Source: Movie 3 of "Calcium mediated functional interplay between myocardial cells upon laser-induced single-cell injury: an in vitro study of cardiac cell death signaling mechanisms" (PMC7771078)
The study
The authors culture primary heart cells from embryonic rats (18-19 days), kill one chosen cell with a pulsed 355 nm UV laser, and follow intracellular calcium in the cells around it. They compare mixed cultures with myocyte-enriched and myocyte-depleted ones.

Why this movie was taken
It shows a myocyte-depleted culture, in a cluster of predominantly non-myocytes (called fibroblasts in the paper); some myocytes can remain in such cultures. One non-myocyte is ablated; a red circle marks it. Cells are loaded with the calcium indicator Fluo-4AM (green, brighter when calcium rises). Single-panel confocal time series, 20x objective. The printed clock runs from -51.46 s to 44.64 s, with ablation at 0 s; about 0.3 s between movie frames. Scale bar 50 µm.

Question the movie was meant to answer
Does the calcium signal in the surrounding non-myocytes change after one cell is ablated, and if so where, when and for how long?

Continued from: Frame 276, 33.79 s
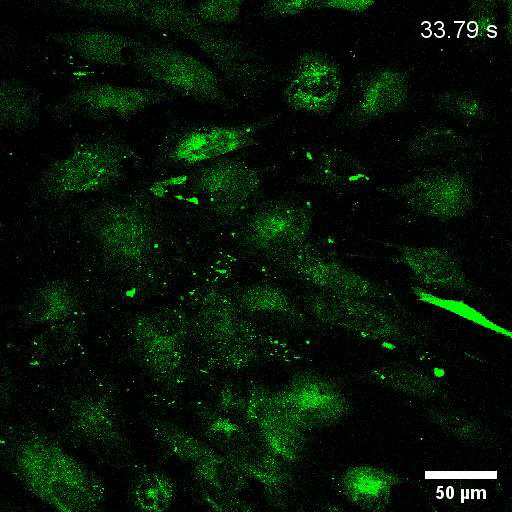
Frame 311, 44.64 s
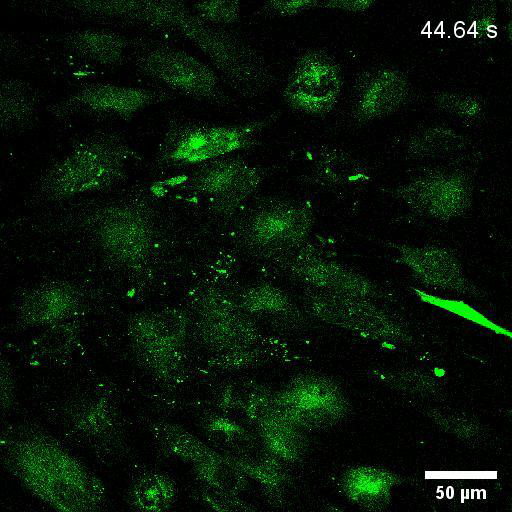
The non-myocytes have largely cleared the injury-evoked calcium rise. Most responders, including the isolated lower cell, are at or slightly below their resting Fluo-4 levels, so pumps are keeping up with release and leak. No second wave crosses the cluster. The cell at the upper edge is back to rest, which completes a late transient.

The cell near the left edge fires again, peaking at about 41 s, some 21 s after its previous pulse. That spacing matches its two pulses before the injury, so it is a spontaneous oscillator whose rhythm runs largely independently of the wound. The flat upper-left cell peaks at about 36 s and fades only partly by the end.

The ablated cell stays dim but is not empty. After falling to about half its resting signal by 7 s, its marked region has crept back close to that level. A cell that has lost its membrane should not regain dye, so it may have partly resealed, or signal from overlying cytoplasm may contribute.

Local injury thus evoked a multicellular response of mostly 5-20 s per cell, with oscillations in several cells; whether ATP or gap junctions carried it remains unresolved.

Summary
Resting cardiac non-myocytes mostly keep cytosolic calcium low by balancing leak against removal. Before injury the culture is not silent: a left-edge cell pulses at about -35 and -13 s, and a granular cell rises slowly by 60% and recovers. At 0.00 s the marked cell brightens where it was struck; within about 1.3 s its neighbours rise. The response then reaches the two-process and curved cells (about 2.2 s), triangular cell (about 3.5 s), broad flat cell (about 4.7 s), isolated lower cell (about 6.5 s), mottled and oval cells (about 7-8.4 s), a cell 225 µm away (about 10 s) and a tapered upper-left cell (about 12-19 s).

Calcium probably comes from the endoplasmic reticulum through IP3 receptors, and pumps then clear it. Several cells oscillate at intervals of about 5-9 s before recovering. By 44.64 s most are at baseline, including the isolated lower cell, which was bright before injury and was back there by 23 s.

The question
Yes: calcium changes in the surrounding non-myocytes. It rises beside the injury within about 1.3 s, passes 100 µm by 4 s and 225 µm by about 10 s, with upper-left cells following until about 19 s. Most cells stay above half their peak for 5-22 s. A circle at -0.31 s marks the target, so distances are measured from it. The movie answers whether, where and when well, and how long for most cells. It cannot say which late single-cell rises are injury-evoked, because some cells fire spontaneously; the left-edge cell keeps a spacing of about 21-22 s in both its pre-injury and its post-injury pair of pulses. The spindle cell is saturated. The route, ATP or gap junctions, remains unanswered.

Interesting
First, the front slows, from about 40 µm/s or more beside the target to 30 µm/s at 110 µm and about 20 µm/s at 120-225 µm; the latest cells give 8-15 µm/s. Distance grows roughly as the square root of time, as for diffusion. In astrocytes, a fast proximal wave through gap junctions (23 µm/s) gives way to slow ATP diffusion (9 µm/s; PMC5640625). A similar handover is my guess here; confidence is moderate, as onset order is irregular. Apyrase, gap-junction blockers and sideways perfusion would test it.

Second, the triangular, small lower, isolated and oval cells show two or more peaks, out of step with neighbours. I am confident of the peaks, less of the cause. Each cell probably runs its own IP3 cycle; calcium-free medium and store depletion would show whether entry or release sustains it.

Third, the granular cell stays flat beside the strongly responding triangular cell, just after its own spontaneous transient. Refractory stores or missing receptors could explain this. Repeating the injury later, or applying ATP uniformly, would distinguish them.

Fourth, the target regains much of its signal, whereas the ablated cell in the paper's Movie 2 loses nearly all its dye for good. It may have partly resealed. A membrane-impermeant dye would tell.

